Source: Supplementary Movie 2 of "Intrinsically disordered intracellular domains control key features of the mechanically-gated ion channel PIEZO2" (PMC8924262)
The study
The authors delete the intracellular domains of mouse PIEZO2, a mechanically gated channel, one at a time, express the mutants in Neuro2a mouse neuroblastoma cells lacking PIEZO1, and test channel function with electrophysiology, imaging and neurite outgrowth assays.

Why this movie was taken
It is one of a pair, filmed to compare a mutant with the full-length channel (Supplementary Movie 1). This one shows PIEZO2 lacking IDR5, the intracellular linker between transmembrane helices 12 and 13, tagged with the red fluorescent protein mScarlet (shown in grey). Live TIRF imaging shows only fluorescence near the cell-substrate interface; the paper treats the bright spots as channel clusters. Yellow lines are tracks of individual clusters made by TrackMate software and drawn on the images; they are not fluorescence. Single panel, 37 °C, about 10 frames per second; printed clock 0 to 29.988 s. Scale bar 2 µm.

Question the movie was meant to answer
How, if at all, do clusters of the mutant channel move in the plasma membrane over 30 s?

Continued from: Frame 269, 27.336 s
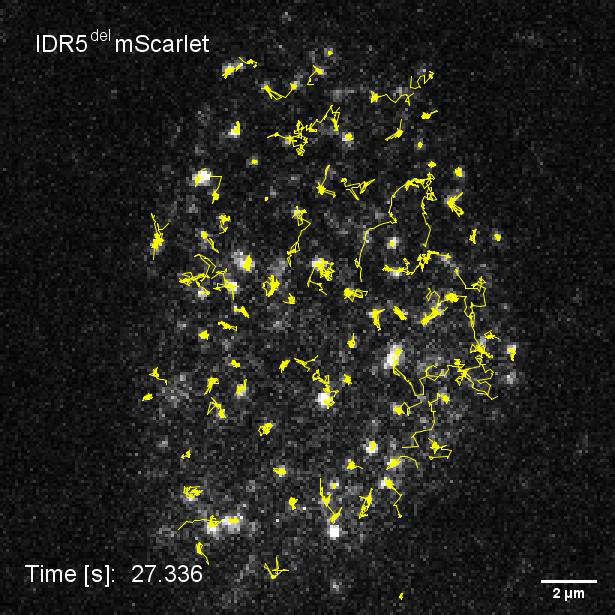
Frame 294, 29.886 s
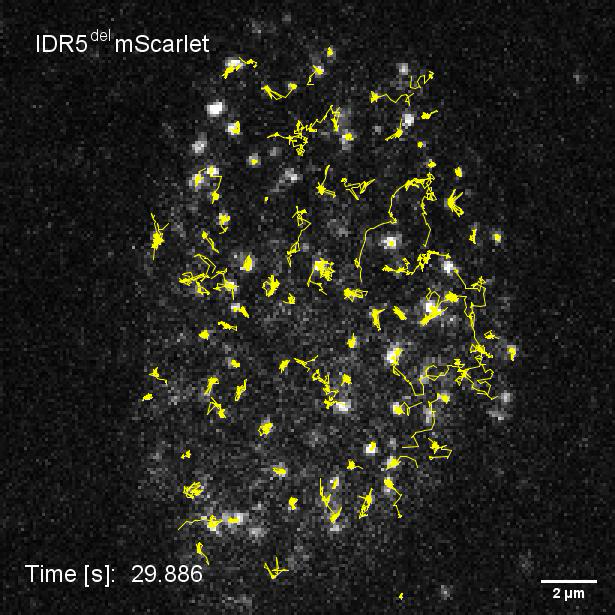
The IDR5-deleted channel ends the movie as it began: most clusters stay held, while a minority move or are exchanged at the basal surface. Near the upper side margin, a very bright cluster apparently left a confined pair, moving about 1 µm toward the upper margin between 28.2 and 28.6 s, then faded as the pair remained. Another very bright spot about 1 µm further on by 29.9 s could be the same cluster or a newcomer. In the upper interior, an untracked cluster crept inward about 0.8 µm from 28.2 to 29.5 s before dimming. The very bright lower-central cluster slid roughly 0.7 µm, consistent with release from a weak trap.

The former fast cluster did not reappear distinctly along its track. About 1 µm past the track's end, a cluster brightened strongly between 27.9 and 28.8 s and has been held there since, but no visible path links the two, so the final run remains doubtful.

Over 30 s, most tracks form small knots and a few extend several micrometres, while many short-lived clusters go untracked. Losing IDR5 thus abolishes neither clustering nor confinement; whether it loosens them requires the full-length comparison.

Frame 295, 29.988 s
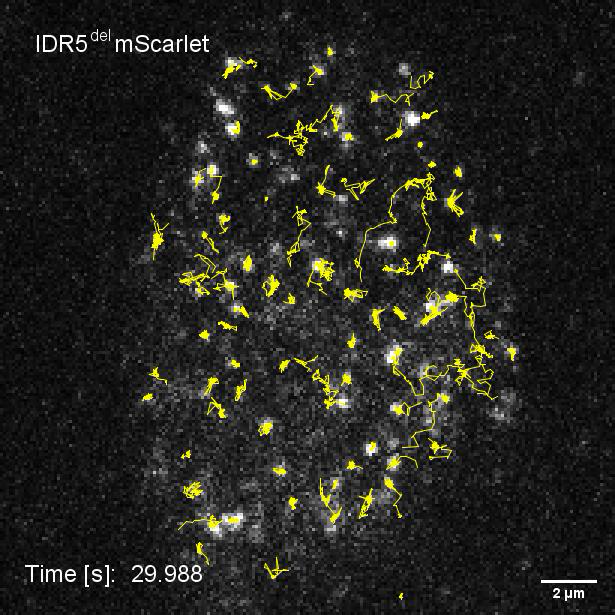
The IDR5-deleted clusters are essentially unchanged over this final 0.1 s: nearly all stay at their sites, as expected if the structures holding them last far longer than a single frame. The clearest displacement is at the upper side margin, where the very bright cluster I could not identify as a wanderer or a newcomer shifted about 0.3 µm inward, toward the cell interior, and looks elongated. It is therefore not firmly held. A step this size in 0.1 s is within reach of free diffusion, with an apparent coefficient of roughly 0.2 µm²/s, but one step cannot exclude vesicle transport or a second cluster appearing alongside.

Holding is long but not permanent: of 60 bright clusters at 0 s, about two thirds still had a spot at the same site after 5 s and about 28% do now, against roughly 9% expected by chance, with bleaching adding to the losses. Without IDR5, the channel still clusters and most tracked clusters remain confined. In the companion full-length movie, clusters wander further, a median of about 0.2 µm in 1 s against about 0.1 µm here, so this pair gives no sign that the deletion loosens them; one cell of each cannot settle it.

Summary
PIEZO2 is a mechanically gated cation channel. Here its IDR5-deleted form sits as dozens of discrete clusters at the basal surface of a Neuro2a cell, already clustered at 0 s. Most tracked clusters jiggled within small patches. About two thirds of the bright clusters at 0 s still had a spot at the same site after 5 s, and about 28% at 29.988 s (about 9% expected by chance), including interior spots and a lower-margin pair. Actin, adhesions or endocytic structures probably hold them, but none is labelled.

A minority moved in bursts separated by pauses. One central cluster ran about 1.2 µm between 2.75 and 3.57 s, turned, halted by about 4.3 s, then crept and stepped on, ending roughly 4.5 µm from its start by 17.7 s. A lower-interior cluster stepped, paused and stepped again between 10.8 and 13.8 s before fading. Clusters met and separated without proven fusion. Bright, mostly untracked spots appeared and vanished, especially near the margins (10–11 s, 20–27 s), probably as vesicles approached or withdrew, or through fast lateral movement. Fluorescence above background fell by about a quarter, so bleaching may explain some losses.

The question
Mutant clusters do move, but unequally: the typical linked cluster shifts about 0.1 µm in 1 s, only about 4% of 1 s displacements exceed 0.5 µm, and a few clusters travel one to several micrometres in stop-and-go, often reversing paths. This fits confinement with intermittent diffusion, although vesicle transport may explain some runs. The frames at 9.078, 17.748 and 29.988 s show compact knots beside long tracks, though tracks remain drawn after spots disappear, fast clusters are often missed, and some links are doubtful, such as the fast cluster's last leg.

The full-length movie shows no tighter restraint. Measured the same way, its clusters shift about 0.2 µm in 1 s, about 15% of displacements exceed 0.5 µm, and its spot pattern is lost faster (correlation after 1 s about 0.5, against 0.66 here). The deletion therefore does not visibly free clusters in this pair. It would be wrong to conclude that it immobilises them: there is one cell of each, and the full-length cell is brighter and more crowded, which inflates apparent movement (isolated spots still differ, but less). Other work reports that IDR5 is needed for responses to cytoskeleton-transmitted force [PMC10240422]. A later single-molecule study found that deleting it raises mobility, and noted that earlier dense TIRF tracking, which cannot separate surface from intracellular pools, had found no change [PMC13149025]. Clusters may thus hide how single channels are tethered.

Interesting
1. Short-lived bright clusters recur near the margins (22.0–22.4 s, 24.8–27 s), including two that lit up together just beyond the lower margin at 26.4–26.5 s. This could mean local vesicle traffic. I am confident they come and go, but unsure of the mechanism. A pH-sensitive extracellular tag would distinguish surface channels from vesicles; dynamin inhibition would test endocytosis.

2. Neighbouring clusters overlap and then resolve again (9.7–12.5 s, 22.7–24.0 s), suggesting a shared confinement zone rather than fusion. My confidence is moderate, because close passage looks similar at this resolution. Faster two-colour single-particle imaging, with actin or clathrin labelled, would test it.

3. One cluster switched between a run of about 1.5 µm/s, slow creep and pauses, which could mean a vesicle on microtubules or diffusion between traps. The switching is fairly clear, though its identity after it faded around 22.2 s is not; the cause is uncertain, and it is a single example. Nocodazole should abolish microtubule-based runs, while latrunculin should lengthen excursions if actin sets the traps.

